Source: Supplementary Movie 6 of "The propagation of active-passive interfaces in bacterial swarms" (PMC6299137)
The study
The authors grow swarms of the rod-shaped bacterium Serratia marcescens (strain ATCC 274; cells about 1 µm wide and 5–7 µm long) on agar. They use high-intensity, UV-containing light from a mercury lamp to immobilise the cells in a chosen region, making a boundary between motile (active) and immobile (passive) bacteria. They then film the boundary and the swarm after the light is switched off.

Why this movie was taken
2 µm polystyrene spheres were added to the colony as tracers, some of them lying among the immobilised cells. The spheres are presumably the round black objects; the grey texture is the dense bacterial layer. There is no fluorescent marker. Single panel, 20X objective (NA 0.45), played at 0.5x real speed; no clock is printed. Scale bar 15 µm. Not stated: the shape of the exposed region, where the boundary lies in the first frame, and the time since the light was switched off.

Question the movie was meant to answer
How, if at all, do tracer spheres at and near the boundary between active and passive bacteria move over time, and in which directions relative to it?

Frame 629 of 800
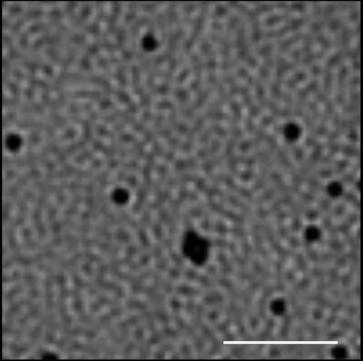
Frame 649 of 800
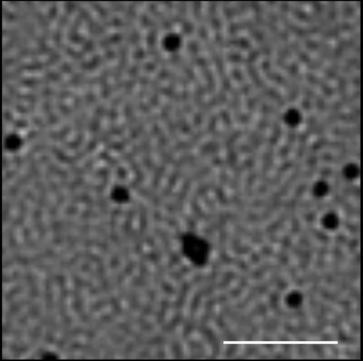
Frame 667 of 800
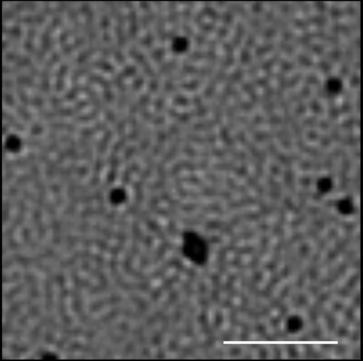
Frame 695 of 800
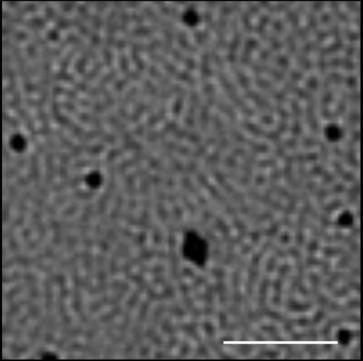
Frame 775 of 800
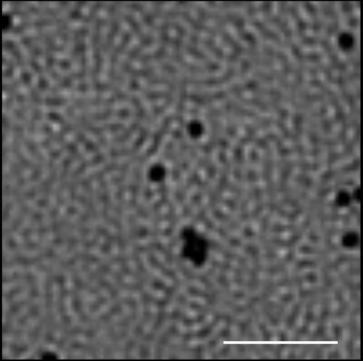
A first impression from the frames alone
Two held spheres yield in the same window and creep toward each other along the rim before both leave upward. Seen: from about 667 to 707 the former partner creeps roughly 5 µm up and left. Over the same frames the left-border sphere makes its fastest inward (rightward) creep, roughly 1.4 µm. Their separation falls from about 14 to about 9.5 µm. The partner is then swept up and right by 730, and the left-border sphere rises and has left by 775. The notes treated these as separate events. Inference: opposite, converging motion along the rim argues against one continuous edge current at that time. It would fit a local stagnation flow, with fringe material squeezed in from both sides and expelled into the swarm. A single swarm whirl loading the whole rim, or a coincidence of two independent releases, could also explain it.

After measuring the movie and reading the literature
Two trapped beads drift closer, mostly separately
In one case, two plastic beads stuck at the edge of an immobilised patch of swarming bacteria come closer before both are carried off, but one does most of the moving and the other pauses while the first is fastest, so two local releases explain it better than one squeezing flow, though a brief converging flow late in the event is not excluded.

In this movie a swarm erodes a patch of light-immobilised Serratia. Two 2 µm spheres are the last held on its upper rim: P, survivor of an earlier pair, and L, near the left border. The first reader saw them creep toward each other before leaving and proposed a stagnation flow squeezing fringe material from both sides.

The motion is real, in one event. From frame 667 to 707 P moves 3.7 µm left and 3.5 µm up, L moves 1.4 µm right, and separation falls from 15.6 to 9.5 µm. Tracking noise is near 0.12 px and the fixed clump does not drift.

The evidence on cause is split. For a shared flow: rod-texture velocimetry shows convergence along the rim in 667-715, stronger than in any of nine earlier windows, and from about 681 it persists after the part of the gap nearest P is left out. This is a real point for the first reader. Against a flow moving both spheres throughout: P supplies about 80% of the closing; L pauses while P slides fastest in 679-690; during L's first step its side of the gap shows no convergence; outward flow there is no greater than before. Texture around P is already mobile while L's is mostly held. L made similar advances earlier while P was still and continued after P had gone. When the pair's other sphere left, 3 µm from P, neither P nor L moved. The velocity correlation between them is not significant, and velocimetry is weaker at L's slow speeds.

I therefore favour mainly local releases as one retreating front loosens the rim at two places, at about 65%, with a late converging flow acting on both at about 25%. Which eddies drive each sphere is inferred, not tested. No other movie opened showed held tracers to repeat it.

The main part is already published. The tracer in Fig. 4a is P: my track, flipped vertically, overlays the printed path with 0.24 µm residual, against at least 2.1 µm for 38 other segments, and its speed history is similar. The paper describes this slide followed by escape through normal streaming between vortices, and shows vortices working at the interface. Its other tracer figure, Supplementary Fig. 10, concerns the active swarm. Only L's accompanying creep is left, one unrepeated case beside a published trajectory.

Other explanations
- Local stagnation/outflow between whirls acting on both spheres, at least from about 681 (about 25%). For: the convergence listed above, and L's 697-702 step falls inside it. In 687-709 tangential texture velocity from L to P runs +0.61 to -2.42 µm/s with outward normal flow throughout, 0.2-2.0 µm/s. Against: the sign change lies beside L; no L-side convergence during L's first step; L-side outward flow is not special (0.21-0.35 µm/s in 667-715, against 0.51 at 653-673 and 0.32 at 625-645). n = 1.
- One whirl loading the whole rim (about 5%). Against: opposite directions and interleaved timing. Not tested directly, as the flow beyond the left border is out of view.
- Tracking, drift or edge-truncation artefact (<2%). The clump is fixed and L is fully in frame by about 600; before about 541 L is cut by the border, so its earlier stillness or creep is less certain.
- Direct attraction between spheres (<1%): tracked separation is never below 9.5 µm.
PIV check: texture around tracked spheres matches sphere velocity with r 0.84-0.92 and slopes 0.67-0.92 above 2 µm/s, but r 0.64-0.79 and slopes 0.61-0.80 below 2 µm/s. L's slow steps and the weak gap flow sit in that poorer range.

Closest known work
- PMC6299137 (opened; source paper). Same: P's tangential slide and normal escape, attributed to streaming between vortices. Left as new: only the timing and converging motion of a second held tracer (1 case), and the measured texture convergence in the gap in 681-715.
- PMC4613199 and PMC6881698 (search results, not opened): tracers in the fluid above swarms.
- PMC11509676 (search result, not opened): tracers in quasi-2D Serratia suspensions.
Six searches returned no paper on pairs of held tracers at such a rim; that is not proof that none exists.

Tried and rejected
- I first read the gap convergence as mostly P's own sliding layer; removing the 40% nearest P left -0.16 to -0.25 /s in 681-715, so that was narrowed.
- The +0.48 correlation is kept only as non-significant. Full-window correlation of x velocities, -0.13, is also uninformative.
- A first velocimetry run was too slow and unused. A first Fig. 4a overlay, drawn beyond the movie's end, fitted poorly (1.2-2.8 µm) and was replaced by a trimmed path.
- Contour rows of the activity map failed because of border padding. Bottom-edge spheres gave no detections; the clump served as fixed control.

